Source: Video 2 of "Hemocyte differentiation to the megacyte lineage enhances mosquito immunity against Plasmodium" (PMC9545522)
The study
The authors study the circulating immune cells (hemocytes) of adult female malaria mosquitoes, and what the Toll signalling pathway does to their types, behaviour and response to bacteria and Plasmodium. Granulocytes, the hemocytes that stick to glass, include regular granulocytes and a type called megacytes.

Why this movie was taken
It is part of the basic description of how the two cell types behave on glass. It shows one regular granulocyte, perfused from a female and placed live on a glass-bottom slide, in side view (XZ, reconstructed from a confocal z-stack with 1-2 µm steps). Video 1 is the top view; Videos 3 and 4 show a megacyte. Red: Vybrant CM-DiI, a lipophilic dye injected into the mosquito beforehand that accumulates on intracellular vesicles (the caption says microvesicles). Green: CellMask, plasma membrane. One stack every 5 min for 1 h; clock printed; frames repeat, about 13 are distinct. Scale bar 5 µm. No gene-silencing treatment is stated for this cell.

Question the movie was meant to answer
Does the side profile of a regular granulocyte change during an hour on glass, and if so, in which part of the cell?

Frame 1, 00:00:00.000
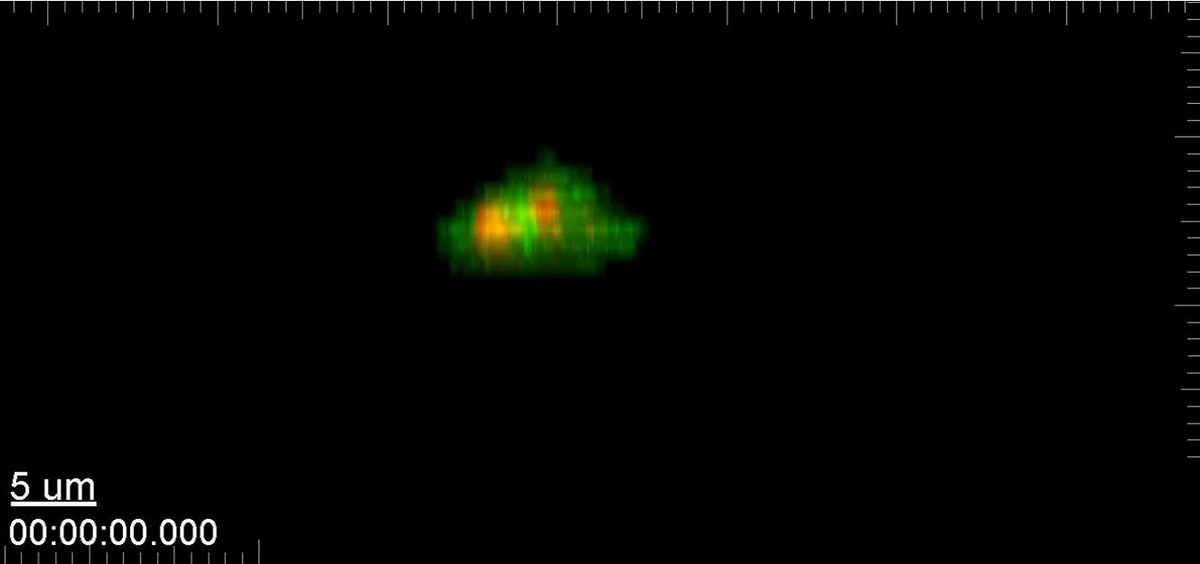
A granulocyte is the mosquito's phagocyte: in Anopheles about three quarters of hemocytes circulate and one quarter sit on tissues [PMC3660217]. In insects generally such cells grip foreign surfaces through adhesion receptors and spread by pushing out actin-driven membrane; Drosophila hemocytes lacking the receptor Eater, for example, cover less glass [PMC4359741]. The hour ahead tests how far a regular granulocyte, without any stated gene silencing, flattens or reshapes once it has settled, as a reference for the megacyte.

At the start this cell is already attached and partly spread. CellMask outlines a dome about 12 µm across, with thinner margins on both flanks that probably represent early lamellar spreading. The signal is 7 µm tall, but the cell is widest and brightest 2-3 µm above its lower limit. That plane is probably the glass and the flat signal beneath it axial blur, since the thin sheet of the megacyte in Video 4 has a similar skirt under it; the cell itself then stands about 4 µm high. The DiI-loaded vesicles are not spread evenly: one large cluster lies in one flank and a second sits about 1 µm higher, nearer the middle, while the margins hold almost none. The top view of the same cell (Video 1) shows them bordering a dye-poor oval core, probably the nucleus, though it is not labelled.

With z-steps of about 1 µm, the stepped outline and the small peak on top cannot be read as fine membrane structure.

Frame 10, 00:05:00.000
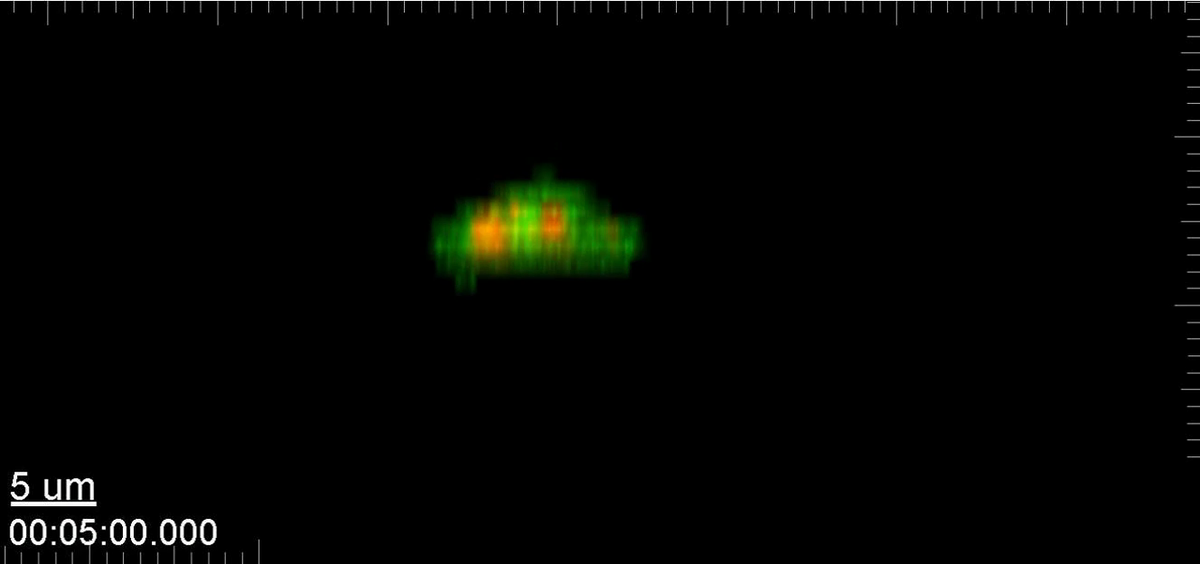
The granulocyte is still spreading, but mostly along the axis this side view cannot show. In the side profile its widest span stays at about 12 µm, so neither margin has advanced measurably in five minutes. In the top view of the same cell (Video 1), the outline grows by about 13%, almost all of it along the hidden axis, from 11.6 to 13 µm, as a notch in the margin fills in. The dome drops by about one z-step and the lower signal broadens, but the vesicle clusters and flanks sink too, so a focus shift could explain much of it and flattening is not established.

The smaller DiI cluster moves away from the large one, their lateral separation rising from about 3 to 3.7 µm, as might happen when the cell's contents shift during spreading. A fainter patch now lies farther out in the vesicle-poor flank, either a few vesicles carried outward by the cytoskeleton or different ones coming into view, so that margin is not wholly vesicle-free.

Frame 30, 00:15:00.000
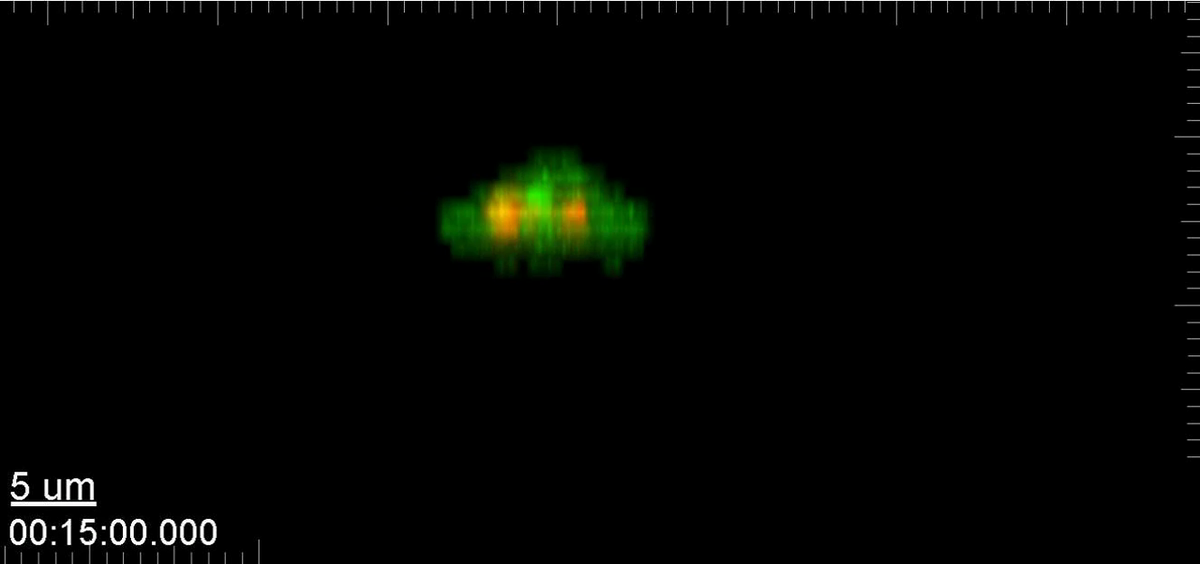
The granulocyte finishes a phase of spreading that leaves its side profile almost untouched. Its span here stays near 12 µm, while the top view (Video 1) shows the outline enlarging by roughly a tenth more between 5 and 15 min, reaching about 13.5 µm along the hidden axis. Flattening is not supported, because the dome is again about 7 µm tall including the blur below and the margins, base and clusters have all shifted up by about one z-step, as a focus shift would produce. The apex cap is broader and the body a little more peaked, but by only one step.

The two main DiI clusters persist, now level with each other and about 4 µm apart laterally, the smaller one having moved outward. The faint outlying patch was still there at 10 min and is now gone from that flank; a similar faint patch appears near one end of the cell in the top view, so those vesicles may have moved around the core, or different ones may have come into focus. CellMask stays concentrated between the clusters as it was at the start. In the top view this is a patch at the opposite end of the cell from the new DiI patch, and could be endocytic membrane or folded surface membrane.

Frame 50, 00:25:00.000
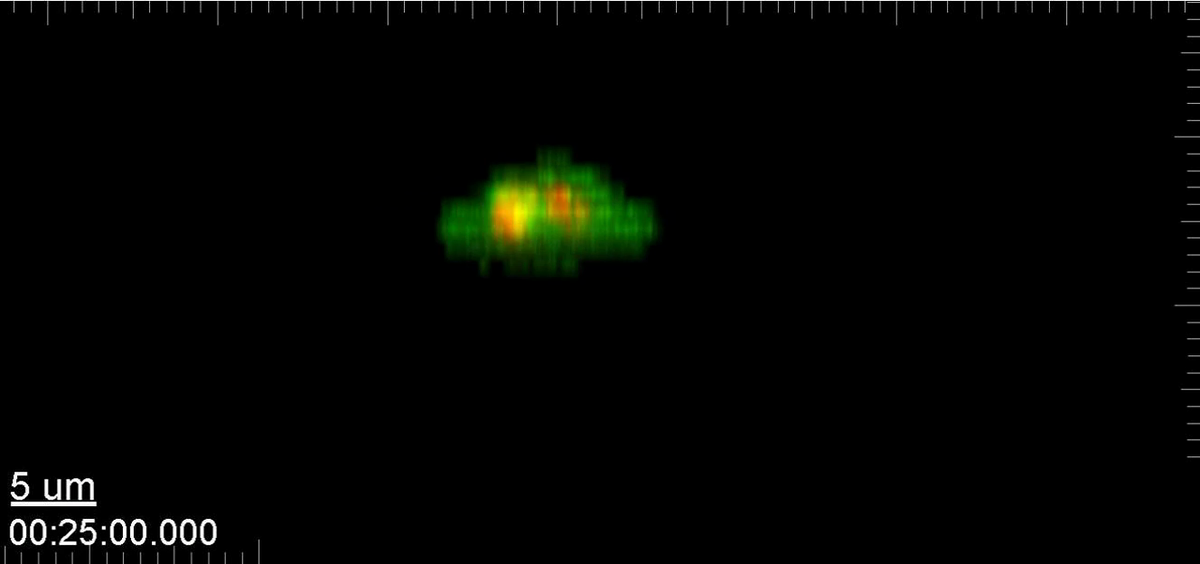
The granulocyte stays anchored while the vesicle-poor margin edges outward by about half a micrometer, enough to bring the span to about 13 µm. This gain appears by 20 min and is still there at 25 min, while the opposite edge stays put, so the margin may have made a small actin-driven advance on one side. The dome remains about 7 µm tall, and the projections beneath it come and go, so flattening is not supported. The outline in the top view (Video 1) has stopped growing.

The clearer change is inside the body: the smaller DiI cluster moves inward and up about one z-step, and fainter signal lies outside it. Its lateral separation from the larger cluster narrows from about 4 to 3 µm, mostly after 20 min. The top view shows that this is not simply an approach: the cluster is also moving in depth, toward one end of the cell, and remains nearly 4 µm from the large one. Some of the fainter outer signal belongs to a separate group near the opposite end.

The concentrated CellMask also shifts and now overlaps the large cluster in side view, but the two lie about 2 µm apart in depth, so this is largely projection rather than membrane meeting the vesicles. The CellMask patch and the smaller cluster move in the same direction, as if the contents at that end were turning together, though transport along microtubules is also possible.

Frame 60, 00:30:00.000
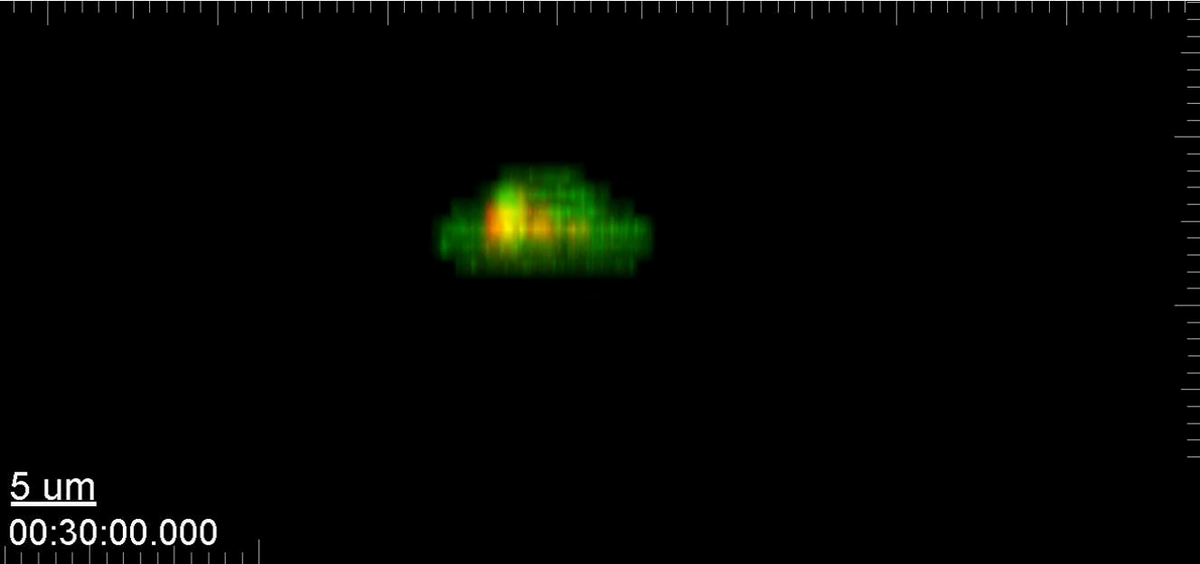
The granulocyte keeps its grip and a span of almost 13 µm, but the earlier advance at the vesicle-poor margin is largely given back: that edge withdraws about 0.3 µm while the opposite one moves out slightly. Such exchanges are small edge fluctuations, too little to call crawling. The small peak is gone, the apex is broader, and the signal below the glass plane fills in, but that lower signal is mostly blur. Total height drops by only one z-step, so real settling onto the glass is not shown.

Vesicle rearrangement continues. The smaller DiI cluster comes to about 2 µm from the large one laterally and sinks about one step more than it does, so focus alone does not explain the change. The top view (Video 1) shows the two still about 4 µm apart, because the smaller cluster lies nearer one end of the cell; it is moving around the dye-poor core rather than joining its neighbor. The fainter outer patch is not a fragment of it but a separate group near the opposite end, about 8 µm away. Within the large cluster, two groups that lay about 2 µm apart in depth at the start have come together. Cytoskeletal transport or turning contents could do this. CellMask appears to cap the large cluster, but its bright patch lies about 2.5 µm from the cluster in depth, beside the smaller one.

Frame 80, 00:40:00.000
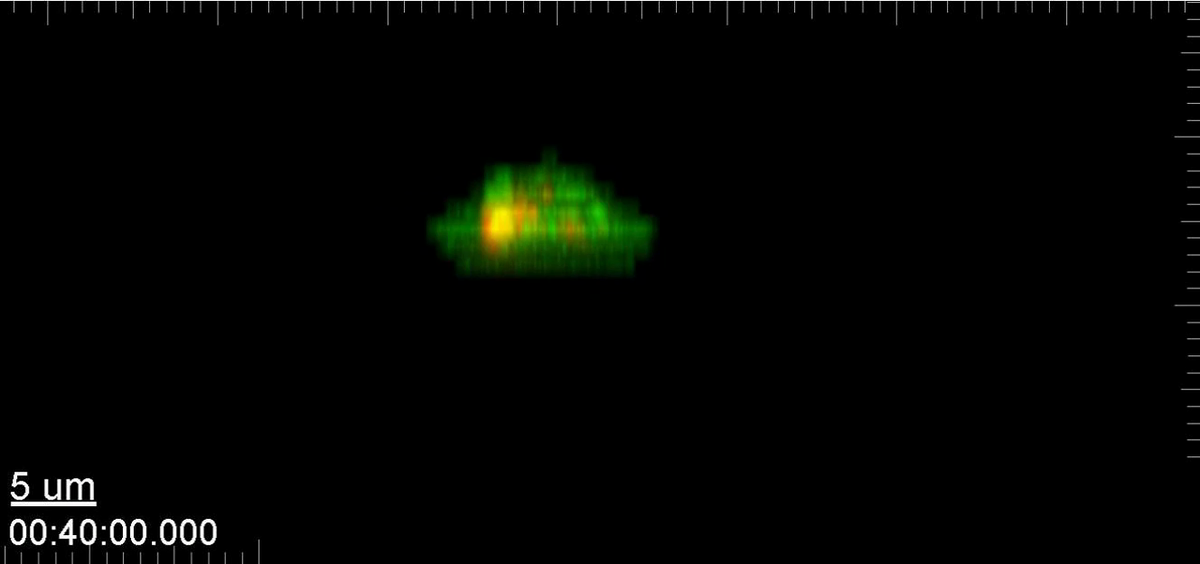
The granulocyte holds its place on the glass while its margins and contents keep moving. The widest span rises from almost 13 to about 13.4 µm, mainly because the vesicle-rich margin extends about 0.4 µm, nearly all after 35 min. Both margins taper to thin edges at the cell's widest level, so this is probably slight lamellar extension, although it is small and seen at one time point. The vesicle-poor edge has again moved out by about 0.3 µm. The lower signal is unchanged at about 10.5 µm but says little about contact, being mostly blur. Body height is unchanged apart from a one-step peak.

The smaller DiI group loosens: most of it has shifted until it lies almost over the large cluster in side view, although more than 3 µm from it in depth, and some vesicles stay behind nearer the apex. The outer patch is the separate group near the other end of the cell. It appears over 1 µm farther out at 35 min and back inward at 40 min, and the top view (Video 1) shows the same excursion, which suggests to-and-fro transport rather than different vesicles in view. The apparent overlap of CellMask with the large cluster weakens and returns as the CellMask patch shifts sideways at its own depth, so it does not indicate accumulating internalized membrane.

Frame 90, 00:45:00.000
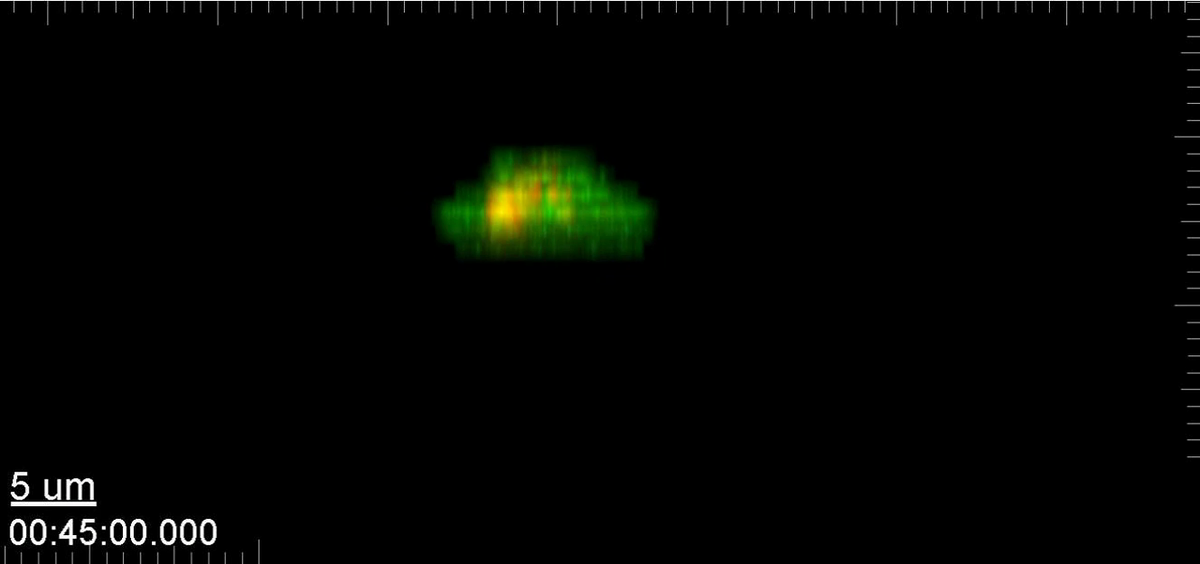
The granulocyte partly gives back its last extension while its vesicle groups line up in side view. The vesicle-rich margin withdraws about 0.3 µm, returning the span to roughly 13 µm, whereas the opposite edge holds. The 40-minute extension was therefore transient, perhaps a brief lamellar probe, or no more than edge fluctuation. The lower signal reads about 0.6 µm wider under the vesicle-poor flank, but base, dome and large cluster have all risen about one z-step, so focus could produce this and new adhesion is not shown. Body height is unchanged, apart from loss of the one-step peak.

The DiI vesicles now appear as an almost continuous arc from the large cluster toward the apex. This is mostly superposition: the top view (Video 1) still shows separate groups around the dye-poor core, the large cluster in the middle of one side, the smaller one toward one end and a third toward the other, spread over almost 8 µm of depth. That third group sits about 0.5 µm closer in, so the vesicle-poor flank looks nearly free of vesicles. Movement of the groups around a central nucleus would fit, by transport or by turning of the contents, but not gathering into one mass. CellMask near the large cluster dims slightly, with no clear trend.

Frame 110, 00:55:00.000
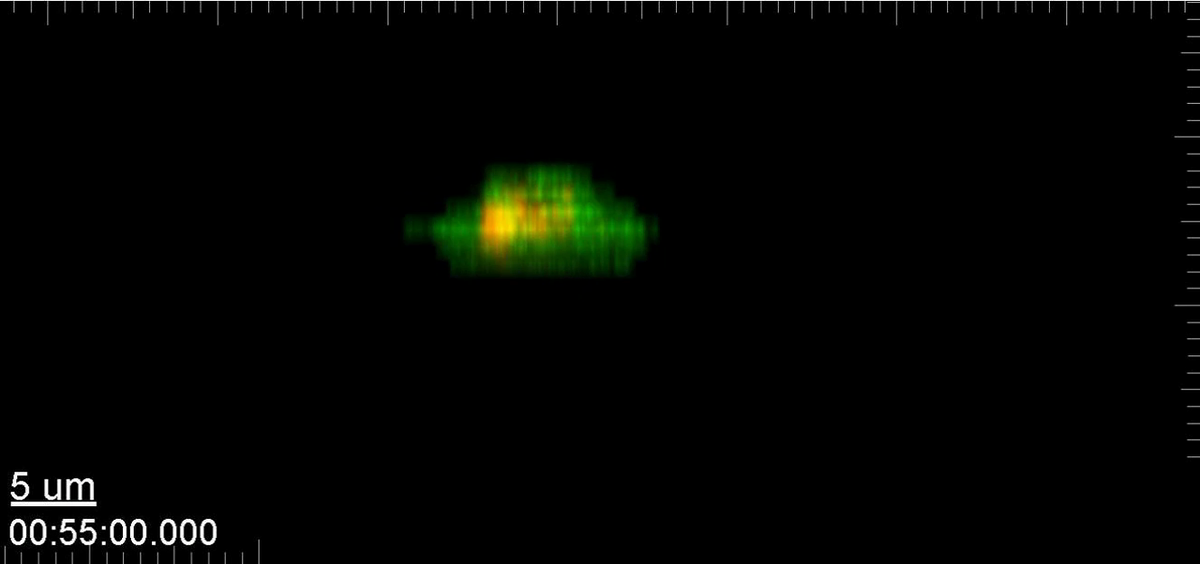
A thin, dim extension of CellMask signal appears beyond the granulocyte's vesicle-rich margin after a quiet stretch. The span is still about 13 µm at 50 min, then reaches about 15 µm at 55 min, and the extension accounts for most of this, reaching about 1.6 µm beyond the body edge, well above earlier fluctuations. A fainter tip shows on the opposite side, where the main margin barely moves. This may be an actin-driven filopodium or narrow lamella, but the top view (Video 1) shows no continuous process joined to either flank, and isolated specks lie beside the cell at matching lateral positions. Signal this faint is near the limit of the top view, so loose CellMask-bearing specks on the glass, seen edge-on, and a real thin process both remain possible. The body keeps its height, since it drops one z-step as a whole, and a peak over the large cluster at 50 min does not last.

Both extensions lie at the cell's widest, brightest level, 2-3 µm above the lower limit of the signal, which suits objects resting on the glass and supports reading the signal beneath as axial blur.

The large DiI cluster stays put, while the arc loosens into patches lower in the body, one 3-4 µm from it, suggesting continued vesicle movement around the core.

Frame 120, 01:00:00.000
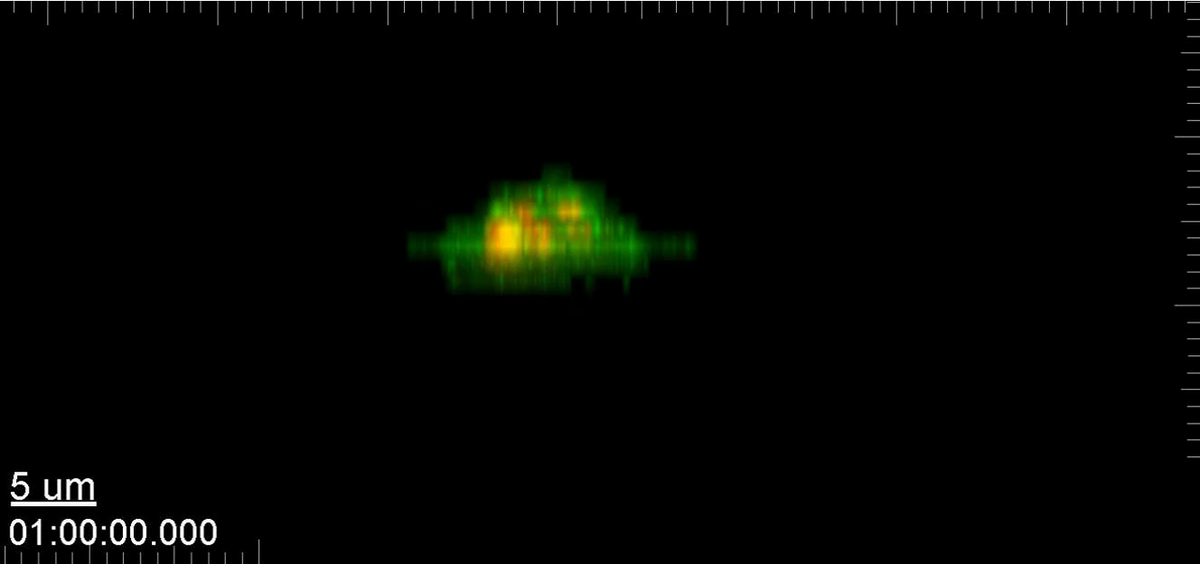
The hour ends with dim CellMask extensions on both sides of an otherwise unchanged granulocyte. At the vesicle-poor margin, the faint tip of 55 min is now a thin band reaching nearly 3 µm beyond the body, about 2 µm more in five minutes. The opposite one persists with its tip almost fixed while the body edge behind it draws in about 0.4 µm. The total span reads about 17 µm, but the body is still only about 12 µm wide and 7 µm tall including the blur, apart from a one-step peak. If the bands are filopodia or lamellae, the cell is protruding at its rim without flattening. The top view of the same cell (Video 1) again shows smooth flanks, about 12 µm apart, with no process that long and with faint specks on the glass beside it. Settled specks lined up by the projection are therefore a serious alternative, although so faint a process could be missed there.

Both bands lie at one level, as objects on the glass would, while the patchy signal below has partly vanished under one flank, as fits axial blur.

The large DiI cluster stays anchored, and the arc resolves into separate patches. The one nearer the apex brightens almost in place in side view. In the top view, the group near one end of the cell has left its earlier position and a bright patch lies about 2 µm closer to the middle, so movement in depth may look like local gathering. No DiI is visible in the bands.

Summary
A granulocyte attaches to foreign surfaces; in insect hemocytes generally, adhesion receptors grip while actin pushes membrane outward. This cell was already attached and partly spread at 0 min, as a CellMask-outlined dome about 12 µm wide. Its signal was 7 µm tall, of which the lowest 2-3 µm is probably axial blur beneath the glass plane. Through 50 min the side profile held, with the span at 12-13.4 µm and margins that advanced and withdrew by half a micrometer or less. The top view of the same cell (Video 1) shows that it nevertheless spread during the first 15 min: its outline grew by about a quarter, mostly along the axis hidden here, and then stayed constant. At 55-60 min dim, thin bands of CellMask appeared beyond both flanks, taking the apparent span to about 17 µm; whether they belong to the cell is uncertain. The body stayed domed.

Inside, the large DiI vesicle cluster remained almost fixed laterally. The smaller one shifted outward (0-15 min), then back across the large one in side view (15-40 min), but the top view shows it moving around a dye-poor core, probably the nucleus, rather than joining it. A third group lay near the other end of the cell. Cytoskeletal transport or turning of the cell's contents could cause this.

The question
The movie answers this partly. The central body does not change its side profile measurably: height varies by about one z-step and width ends near 12 µm. By contrast, the megacyte in Video 4 drops from about 12 to below 5 µm above the plane of its thin sheet and widens from about 23 to 35 µm by 45 min, so flattening on that scale would have been seen. The only large change in profile is peripheral and late, the thin bands at 55-60 min. They may be processes, but the top view shows no matching process and does show loose specks beside the cell, though it might miss so faint a signal. Side view alone also misses the early spreading along the other axis. Coarse z-steps would hide slight flattening, and one cell cannot establish what regular granulocytes usually do.

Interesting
1. The granulocyte's outline grows by about a quarter in 15 min and then stops, while its side profile barely changes. Adhesive spreading may be limited early in a regular granulocyte, or most of it may have preceded imaging. Confidence is high for the growth and low for the reason. Imaging from the moment of landing, with an actin reporter and actin inhibitors, would test it.

2. Dim bands appear on opposite sides within about 5 min at the glass plane. They could be delayed filopodia or lamellae, a response to imaging, or specks of dye-bearing material settling beside the cell. I am confident of the signal, not of its identity. An actin reporter, longer recording, varied light dose and cell-free control fields would separate these.

3. Vesicle groups stay arranged around the dye-poor core while moving relative to one another, and a CellMask patch shifts together with the smaller group. Its apparent overlap with the large cluster is mostly projection, because the two lie 2-2.5 µm apart in depth. Partial turning of the contents or microtubule transport could explain the motion; confidence is moderate for the pattern and low for the mechanism. Faster 3D tracking with nuclear and tubulin labels, with and without microtubule disruption, would help.

